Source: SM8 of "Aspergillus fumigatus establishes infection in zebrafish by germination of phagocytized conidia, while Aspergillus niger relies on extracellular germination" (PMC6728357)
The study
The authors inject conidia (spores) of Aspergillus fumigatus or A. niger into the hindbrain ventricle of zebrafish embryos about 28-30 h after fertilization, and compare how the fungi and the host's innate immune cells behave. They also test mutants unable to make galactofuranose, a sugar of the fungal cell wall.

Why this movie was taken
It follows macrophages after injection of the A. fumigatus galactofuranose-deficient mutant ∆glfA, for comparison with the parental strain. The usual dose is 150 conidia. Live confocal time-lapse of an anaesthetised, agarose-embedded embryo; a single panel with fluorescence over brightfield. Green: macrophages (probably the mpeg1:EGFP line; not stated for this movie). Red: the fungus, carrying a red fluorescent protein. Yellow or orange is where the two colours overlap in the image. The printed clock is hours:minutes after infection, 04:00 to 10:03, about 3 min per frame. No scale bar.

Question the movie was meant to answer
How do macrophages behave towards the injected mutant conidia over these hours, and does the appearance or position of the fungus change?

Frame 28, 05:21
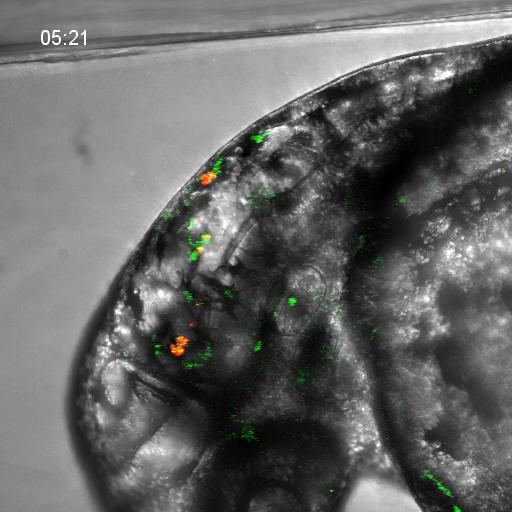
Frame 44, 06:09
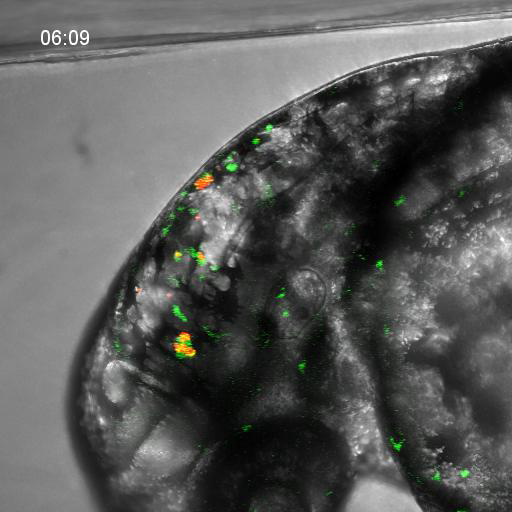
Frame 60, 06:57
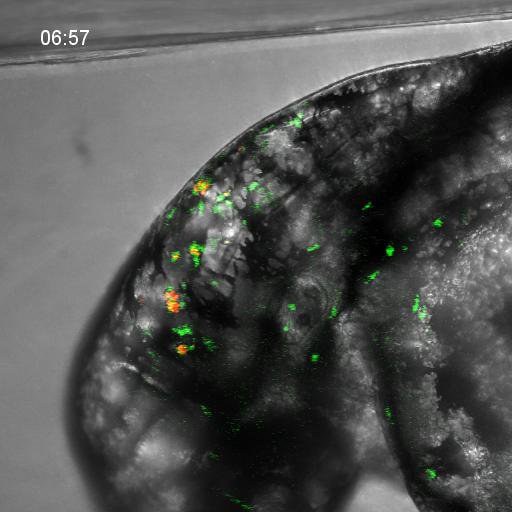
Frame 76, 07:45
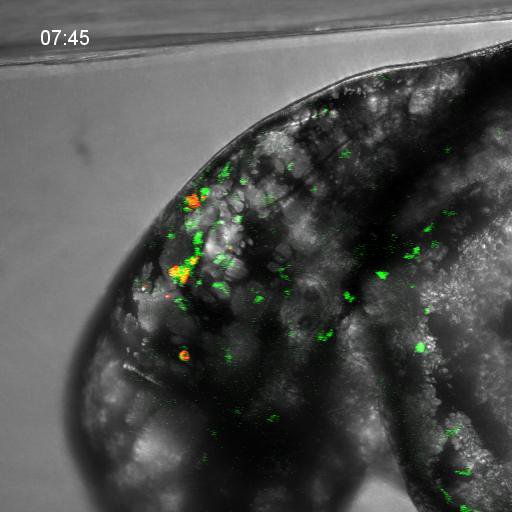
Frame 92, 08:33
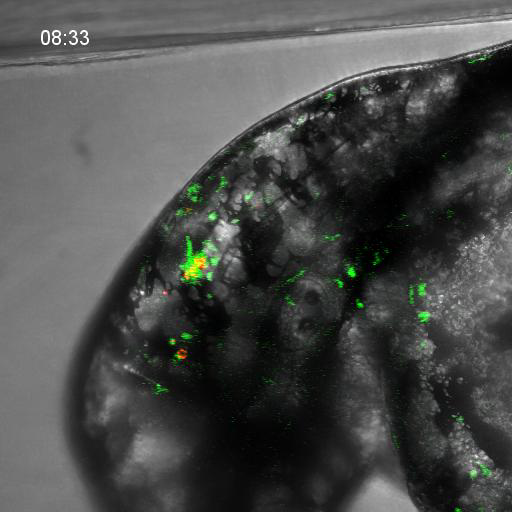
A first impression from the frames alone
The moving cargo has weak macrophage overlap until arrival, then becomes extensively overlapped within a short time. During travel the mass is dominated by fungal signal with thin macrophage signal at its edge. From about frames 69-71 macrophage signal strengthens, and by about frame 80 it overlaps nearly all of the fungus. A dim macrophage, an unlabelled phagocyte such as a neutrophil, or a change in depth could produce this. Shuttling of A. fumigatus conidia from neutrophils to macrophages is known in zebrafish, so a handoff is plausible, but neutrophils are not labelled and transfer was not seen.

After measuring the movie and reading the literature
One spore-laden clump gets swamped by macrophages
One moving clump of fungal spores carries macrophage signal during its journey, and the later jump in overlap happens as it meets another spore-laden macrophage group and more macrophage signal gathers on it, which needs no hidden neutrophil carrier.

The tests that would settle this cannot be run: no z-stacks, no membrane label, no neutrophil label in this fish. What can be measured is overlap.

A clump of A. fumigatus ∆glfA spores leaves the lower group at about 06:40, moves up the hindbrain and meets a second spore group at about 07:40. The first reader saw weak macrophage signal in transit, then sudden coverage, and thought a neutrophil-to-macrophage handoff plausible.

The rise is real, for one object. Green/red is 0.54-0.67 in transit and 1.43 at frame 81. It happens in 1 of 3 long-followed objects here. The transit signal is weaker, but it is not a thin edge: on average 83% of the fungal area is above threshold, against 3% for shifted outlines. Allowing for plausible bleed gives 72%; the harshest settings give 15%, so that figure is not firm. Measured bleed is about 0-10% of red. The mass was greener before it left, so signal rose, fell and rose.

The final rise has visible sources. Fungus-free macrophages arrive from about frame 67, and by frames 73-78 the mass merges with the bright middle group. Merging alone would give a mean green below 100; 161 is reached. Local green rises about threefold; local red rises 15-60% as the second group enters. Macrophage signal was added. Whether that is uptake, transfer or cells lying over one another is untested.

In wild-type SM3 one laden, weakly green group is covered in the same way. A second SM3 object was simply free spores found by a macrophage. The other 8 SM3 objects and all 17 in SM6 show no such rise, so this is an occasional event, not the usual fate.

A neutrophil carrier is unlikely but not excluded. In the neutrophil-reporter movie of the same mutant, 7-10% of fungal area overlaps neutrophils over the first 12 h shown, and clusters move and tighten largely without them. Against me, a few objects there hold neutrophil signal for long spells, and neutrophils lie near spores at 7 h in Figs 2 and 3.

The supplement already says laden macrophages form clusters surrounded by many others and attributes mutant clustering to macrophages. Macrophage clusters and neutrophil shuttling are published too. Left over is one time course, with a dip before the rise that might reflect fading or death of a first carrier. That is untested, and lateral transfer between macrophages is already known.

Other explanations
1. Neutrophil carrier and handoff: about 6%. For: PMC6746390 reports such shuttling; neutrophils are present at 7 h (about 10 per hindbrain with the mutant, Supplementary Fig 1; also seen beside wild-type spores in Figs 2B and 3A); in SM9 some objects carry neutrophil green for long spells (green/red 0.96 at index 154, 1.2-1.3 at 262-304). Against: the carrier region is macrophage-positive; overall SM9 neutrophil overlap is 6.6% at 4-10 h and 10% at 10-16 h; clusters move and tighten there largely without neutrophils. SM9 is one other fish.
2. Macrophage-to-macrophage takeover in the cluster: about 15%; can coexist with the leading explanation. Known process; no transfer resolved.
3. Depth or focus alone: about 5%. Red does not change with green; may explain part of the dip.
4. Display effect: strong red hides moderate green. Likely explains the 'thin edge' impression, not the measured rise.
5. Bleed-through as all of the transit green: about 5%. Three measures give 0.0-0.1, but the two cross-movie ones assume similar settings.

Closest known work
Nearest, opened: PMC6728357 (source). Same: laden macrophages gather into clusters surrounded by other macrophages, stated for wild type in SM3 and echoed for the mutant. Left as new: only the time course of one merger and its dip before the rise.
PMC6091969 (opened, passages): tight, persistent, dynamic macrophage clusters around A. fumigatus in zebrafish, from 1 day. Same end state; later, other strains, no merger in the passages read.
PMC6746390 (opened, passages): neutrophil-to-macrophage shuttling, seven A. fumigatus events in 6 of 22 sequences. Differs: neutrophils labelled, conidia passed singly or a few at a time.
PMC5114448 (tried, not in the open collection): lateral transfer between macrophages during cell death, known here only through citations.

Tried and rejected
Chance overlap (shifted masks); bleed-through (SM9, loose SM8 specks, free SM3 spores); global brightening (free-macrophage green flat at 53-59); repeated frames. The first cross-movie tracker failed through a bug and was redone. A second SM3 'rise' proved to be a macrophage reaching free spores, so it was not counted as a repeat; it is a visible positive control for the measure. The rise rule (from below 0.75 to above 1.2 within 75 min, held 30 min) was set after seeing SM8 and uses display values, so rates across movies are only rough. Trackers join or split objects in crowded areas. My earlier 'red changes little' was too strong and has been corrected.

